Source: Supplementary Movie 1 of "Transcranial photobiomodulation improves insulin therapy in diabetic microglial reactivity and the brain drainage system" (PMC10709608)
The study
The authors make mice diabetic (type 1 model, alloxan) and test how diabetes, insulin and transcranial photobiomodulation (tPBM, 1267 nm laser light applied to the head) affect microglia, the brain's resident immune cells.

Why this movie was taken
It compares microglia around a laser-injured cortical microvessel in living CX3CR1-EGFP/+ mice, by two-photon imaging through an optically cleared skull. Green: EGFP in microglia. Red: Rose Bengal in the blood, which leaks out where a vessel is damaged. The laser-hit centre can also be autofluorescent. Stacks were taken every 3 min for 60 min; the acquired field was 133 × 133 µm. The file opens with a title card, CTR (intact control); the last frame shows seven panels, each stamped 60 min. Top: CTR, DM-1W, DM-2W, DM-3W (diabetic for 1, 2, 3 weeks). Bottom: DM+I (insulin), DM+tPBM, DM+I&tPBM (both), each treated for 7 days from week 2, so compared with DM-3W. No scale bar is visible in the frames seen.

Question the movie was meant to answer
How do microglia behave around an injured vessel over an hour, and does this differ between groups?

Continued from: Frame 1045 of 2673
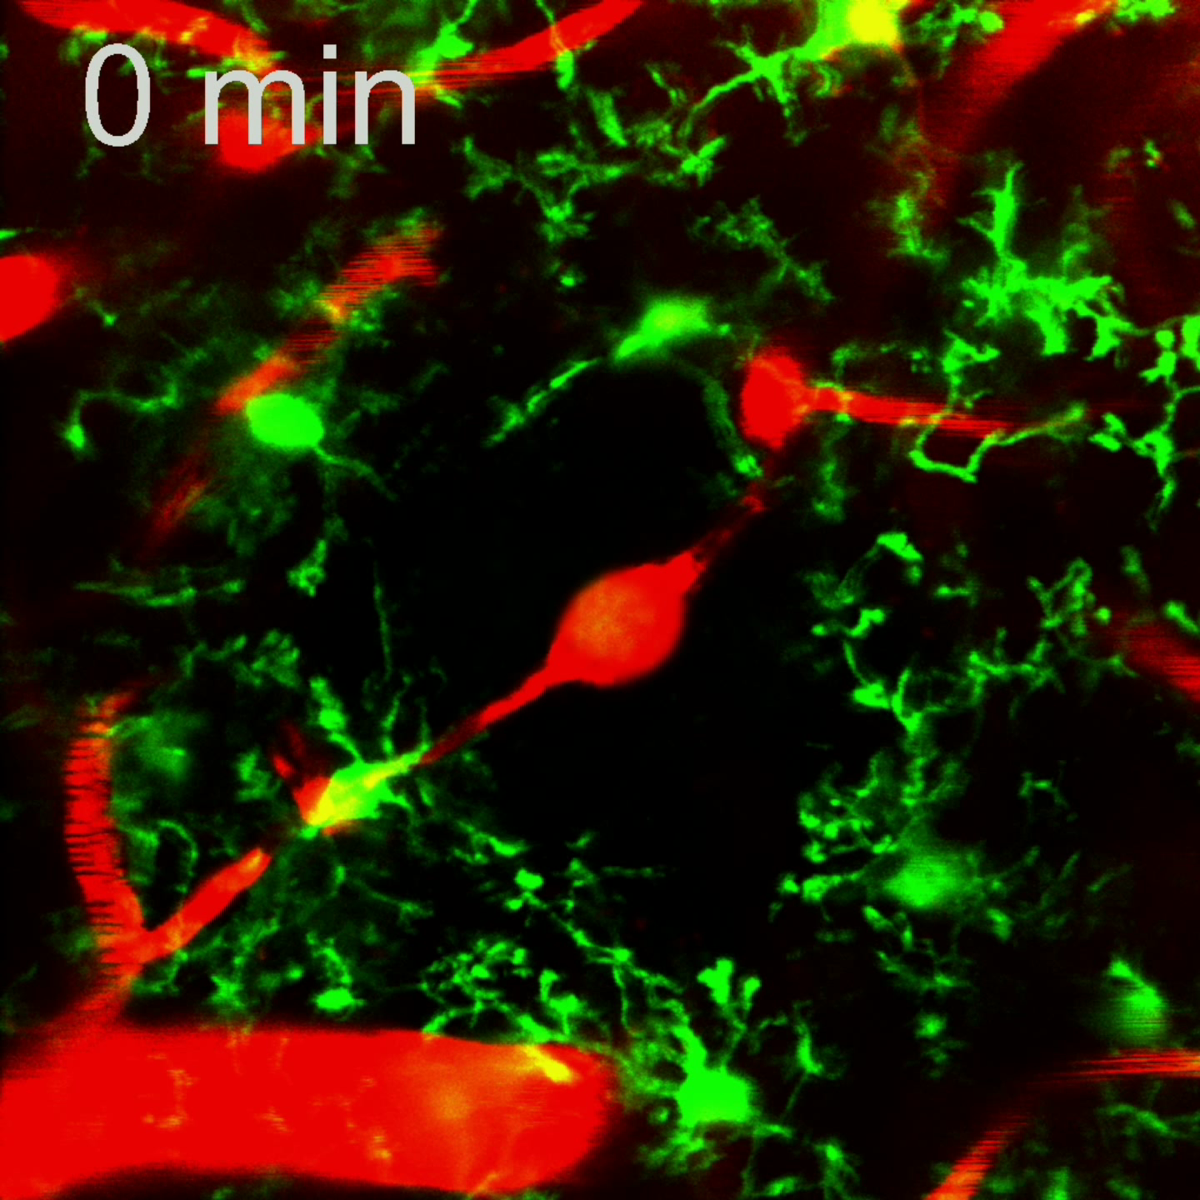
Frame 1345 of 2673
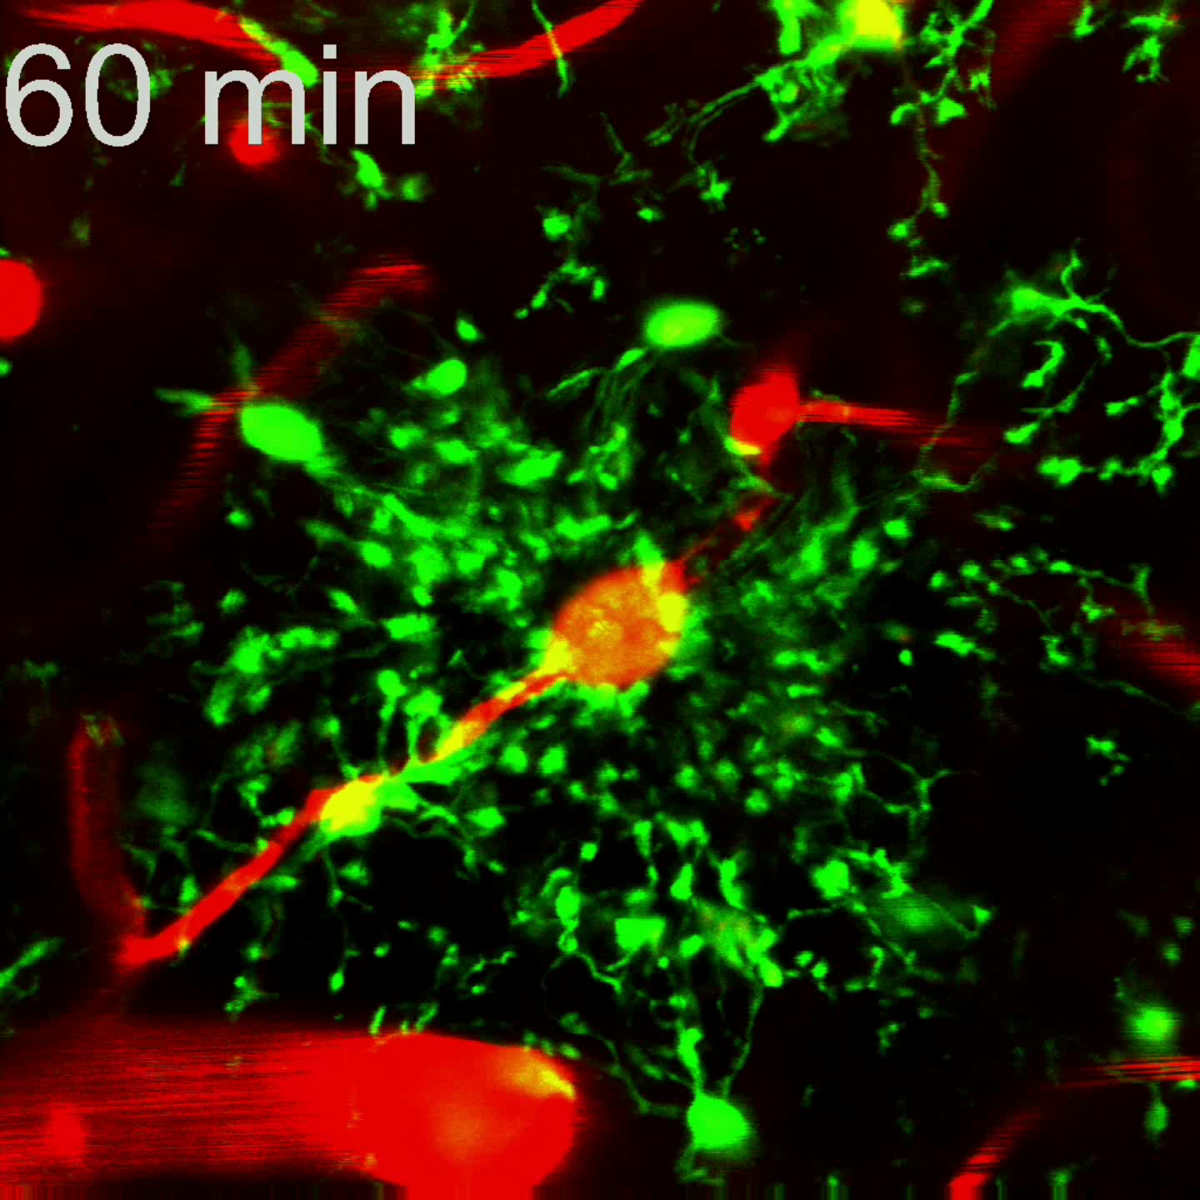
Three weeks into diabetes, the microglia still respond from all sides, but late and slowly. The cell above the burn first loses its two long inward processes by 3–6 min, through retraction or a small focal shift, and the front stays 22–24 µm from the burn until about 12 min. Rounded tips then line the zone by 9–18 min, so sensing is intact, yet the front is still about 15 µm away at 27 min and 10–12 µm at 39 min. The first tips touch at about 45–48 min and broad contact appears only by 57–60 min, missing even my 35 min prediction. Averaging about 0.4 µm/min, and only about 0.5 once under way, this goes beyond the two-week onset lag and fits weaker P2Y12 steering or process extension; a smaller ATP/ADP source could do the same.

The juxtavascular microglion keeps its body in place while its process creeps along the capillary to the burn, perhaps guided by the vessel wall. At the endpoint, bright patches cap the bulge, but most tips remain scattered, so the collar is only beginning to consolidate.

The core's speckled green-channel signal rises by 18 min across an empty gap, favouring autofluorescence there; the late rim fits wrapping. The bulge stays dye-filled without a plume, suggesting the leak is contained before microglia arrive.

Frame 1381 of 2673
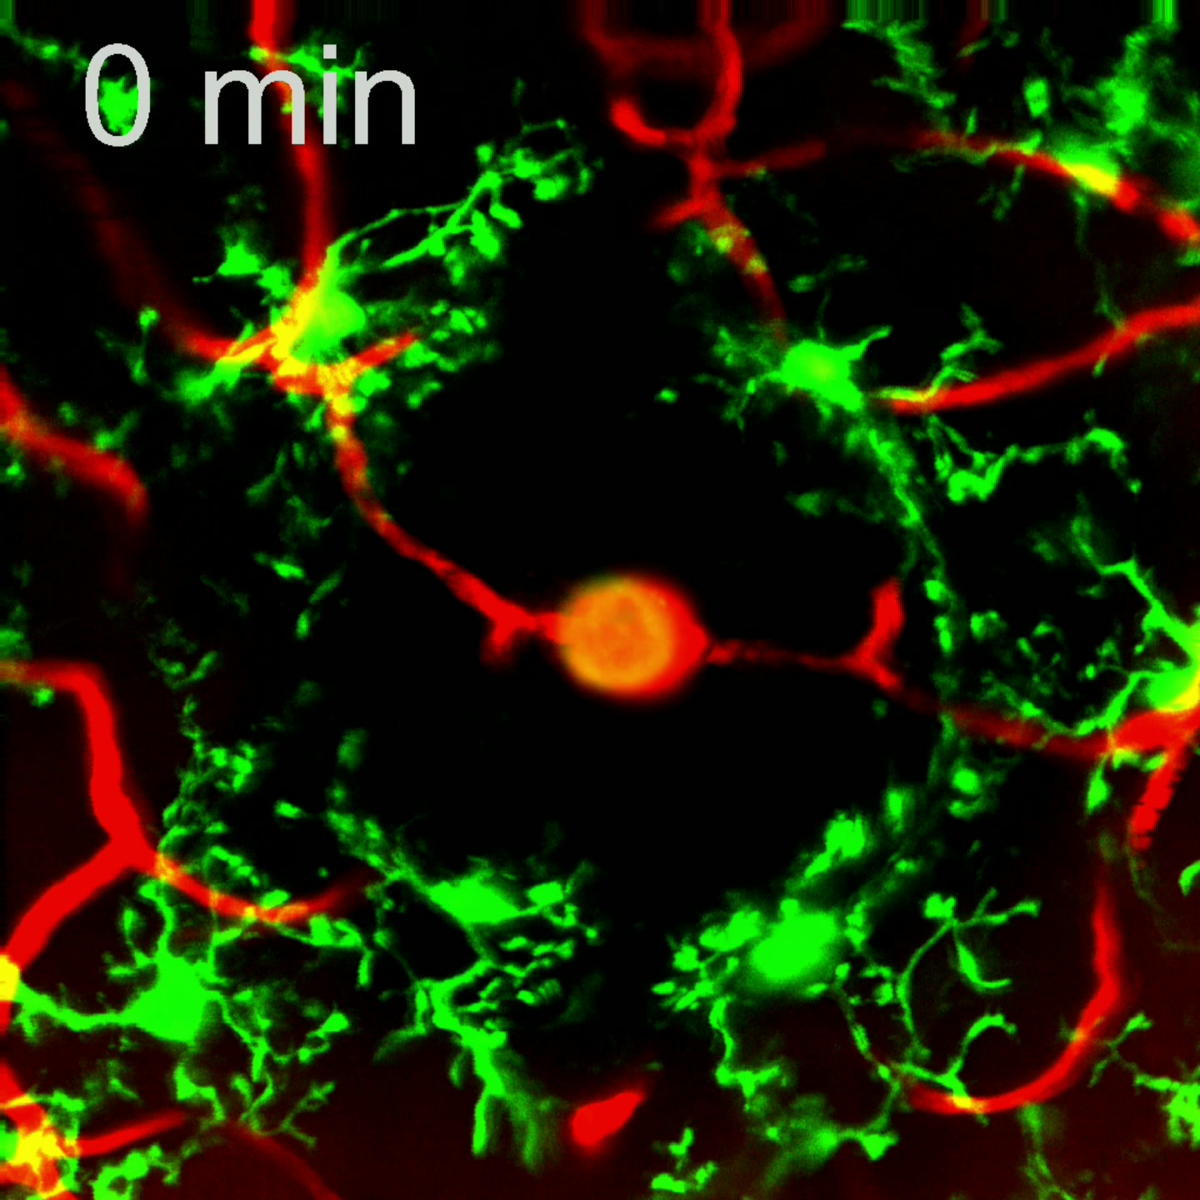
The system is now a diabetic animal given insulin for a week, so its comparator is the untreated three-week group, whose held 60 min image adds nothing. Insulin should lower glucose stress on endothelium and microglia, and in other work it also acts on microglia directly, though neither effect is measured here.

At this first stack the microglia are ramified and ring a wide EGFP-poor zone. Swollen processes at its margin, especially below and to the right of the burn, suggest sensing has begun, but many run along the edge rather than toward the burn. One probable juxtavascular microglion sits at a capillary branch point upstream or downstream of the injury.

Rose Bengal fills both sides of a sharply bounded bulge and thins markedly in one arm, probably from constriction or clotting, with no plume. The smooth green-channel core precedes any contact, so it is probably autofluorescence.

Most leading tips lie about 17–30 µm away. Restored chemotaxis near 1 µm/min predicts arrival by 20–30 min; the untreated 0.3–0.5 µm/min would leave many short at 60 min.

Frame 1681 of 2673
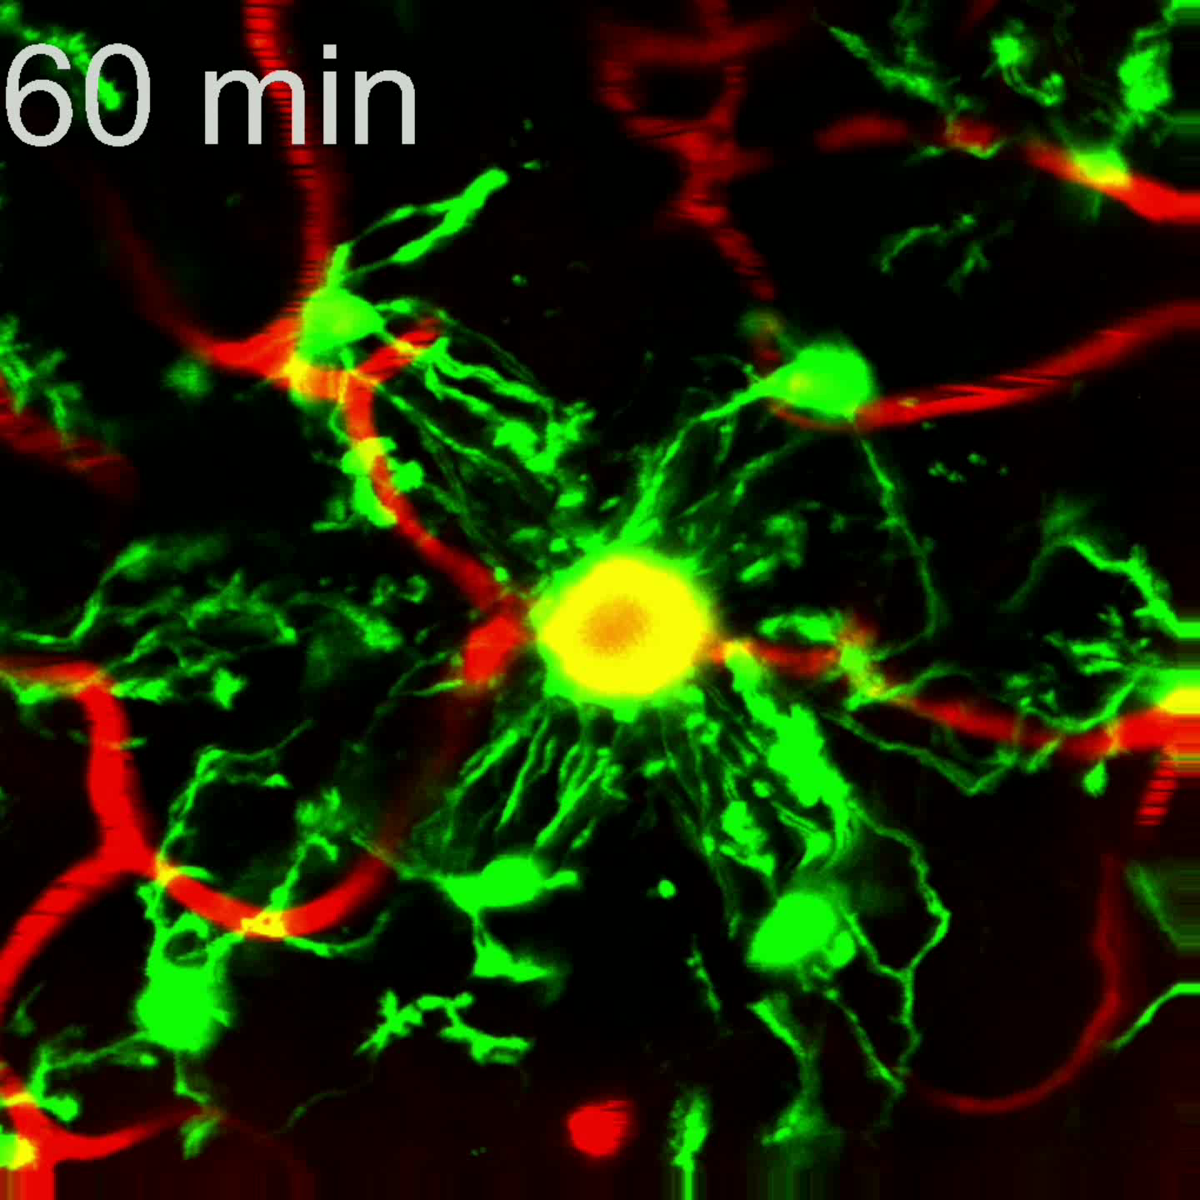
Microglia in this insulin-treated animal complete a far denser collar than in untreated three-week diabetes, but not at the control's pace. The front scarcely moves for 9 min, swollen tips below the burn are about halfway across the empty zone by 18 min and touch it by about 30 min, and those above arrive nearer 36 min. Their mean speed is about 0.75 µm/min, or roughly 0.9 once under way, so the slow start and later speed resemble the two-week animal. Because treatment began at week 2, insulin may have halted further decline rather than restored a normal response, and one animal and one burn cannot prove either.

Green-channel signal begins wrapping the burn's lower side between 33 and 39 min and encircles it by about 45 min, right after contact, which favours EGFP processes over autofluorescence there. Cell bodies stay in place while processes align into radial stalks and far-side arbors thin, probably trading surveillance for containment.

The dye shell widens during the first 30 min, suggesting a local leak before wrapping, with no broad plume. The thin arm refills, perhaps as constriction relaxes, although focal drift is possible.

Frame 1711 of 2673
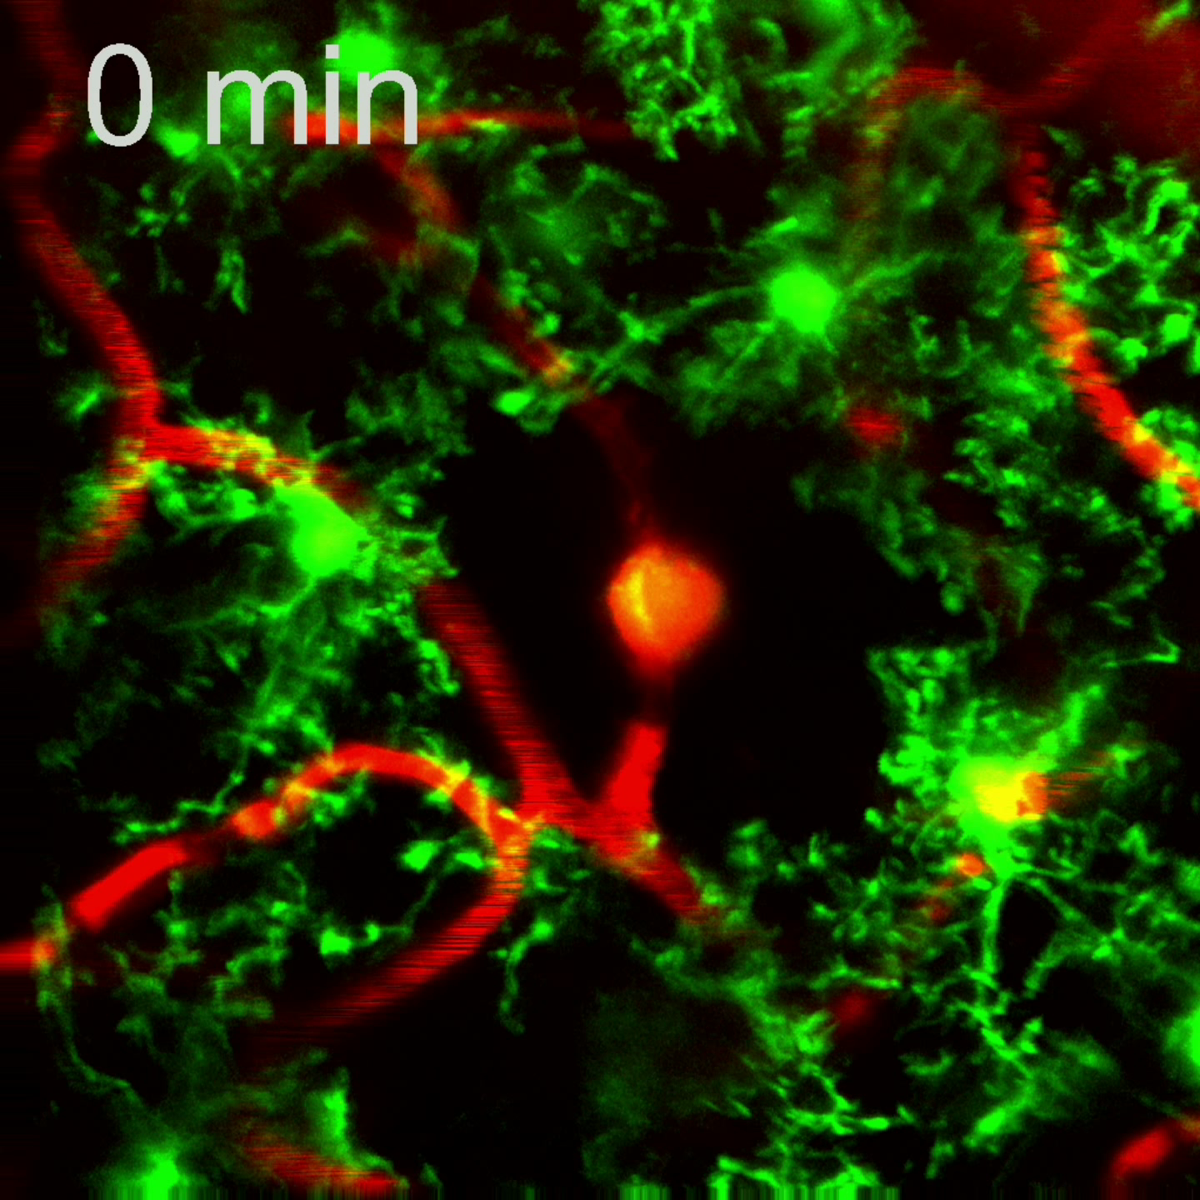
The system is now a diabetic animal treated with tPBM for a week, with untreated three-week diabetes as its comparator; the insulin group's held endpoint added nothing. In other work, 1267 nm light can generate singlet oxygen directly and stimulate brain fluid drainage, so it might ease microglial stress without correcting insulin deficiency, though neither effect is measured here.

At this first stack the microglia carry dense, short-branched arbors around an EGFP-poor zone. Small knobbed tips, especially on the probable juxtavascular cell below and to the right of the burn, suggest early sensing, but no long processes cross yet.

Rose Bengal fills a small, bounded bulge, narrows on both sides and ends in a uniform stump below it, suggesting clotting or constriction. Red-cell streaks in the parent capillary suggest flow continues there, and no plume spreads.

Leading tips lie about 15–22 µm away. Restored chemotaxis near 1 µm/min predicts contact by 15–25 min; untreated speed would take 30 min to over an hour.

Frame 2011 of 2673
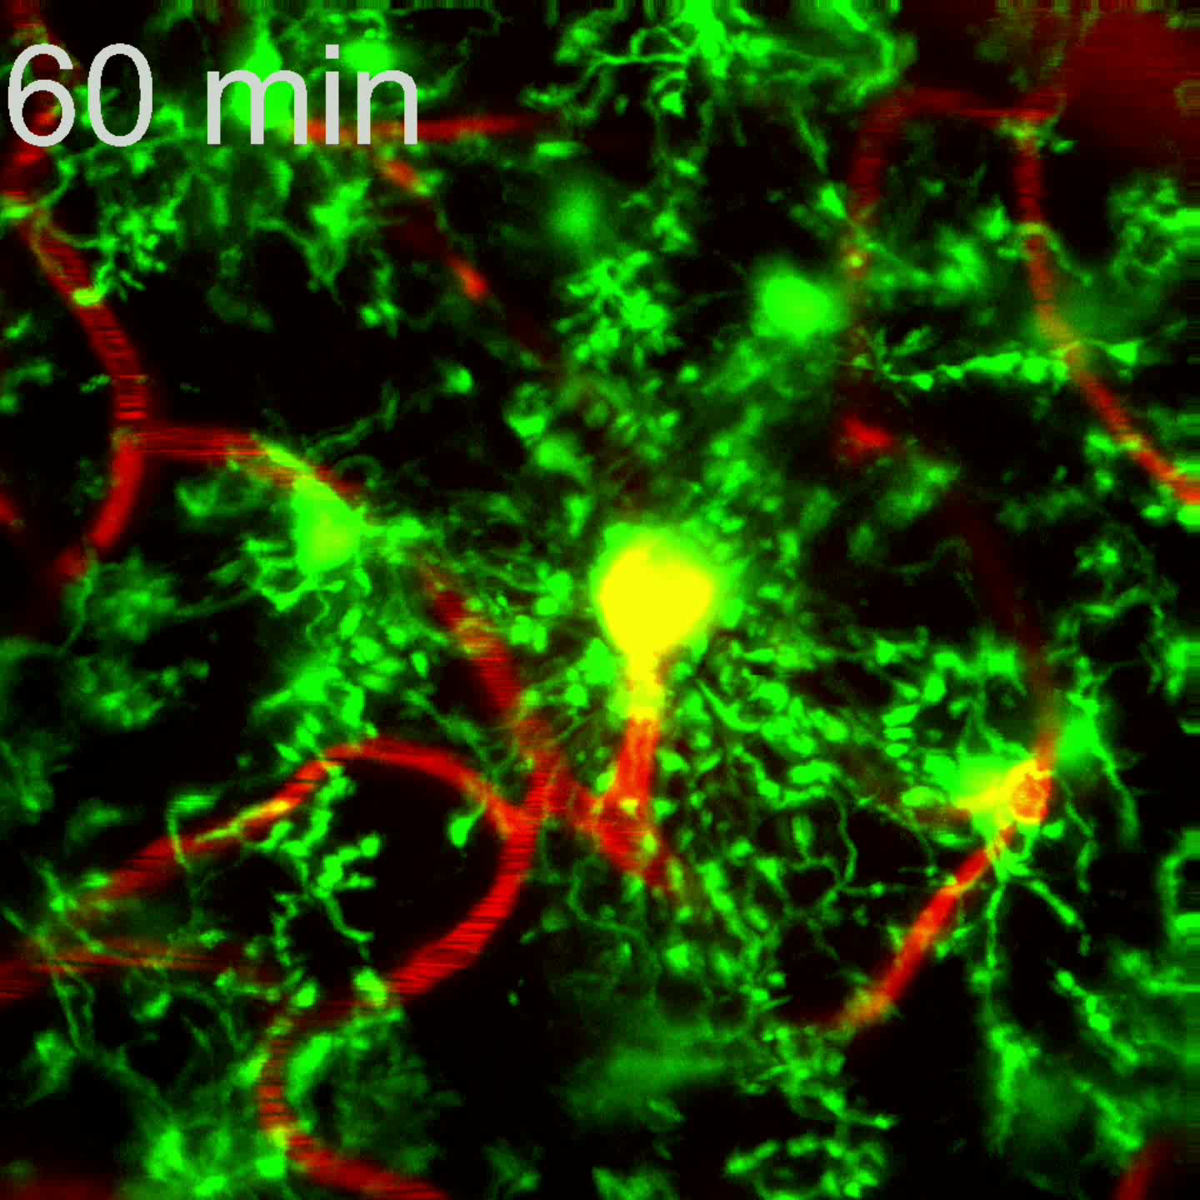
Microglia in this tPBM-treated animal build a dense collar much faster than in untreated three-week diabetes. Tips close in from all sides by 18 min, reach the burn's left flank by 27–30 min and close the last gap on its other side by 33 min. At roughly 0.6–0.8 µm/min, their mean advance resembles that in the insulin-treated animal, but without as long an initial lag, and stays below my 1 µm/min prediction. Stronger purinergic steering or process extension could explain this without corrected insulin deficiency, but one animal and one burn cannot establish a tPBM effect.

The core barely changes through 18 min, then brightens patchily on contact and saturates by 33–36 min. This favours process wrapping over autofluorescence, although the saturated interior remains ambiguous. Processes also sheathe the neck toward the capillary stump, probably sealing the damaged wall.

Neighbouring cell bodies stay put, including the juxtavascular one, while long stalks and swollen tips fill the formerly empty zone. After about 36 min the collar mainly holds. No dye plume appears; the vessel segments emerging below probably reflect focal drift.

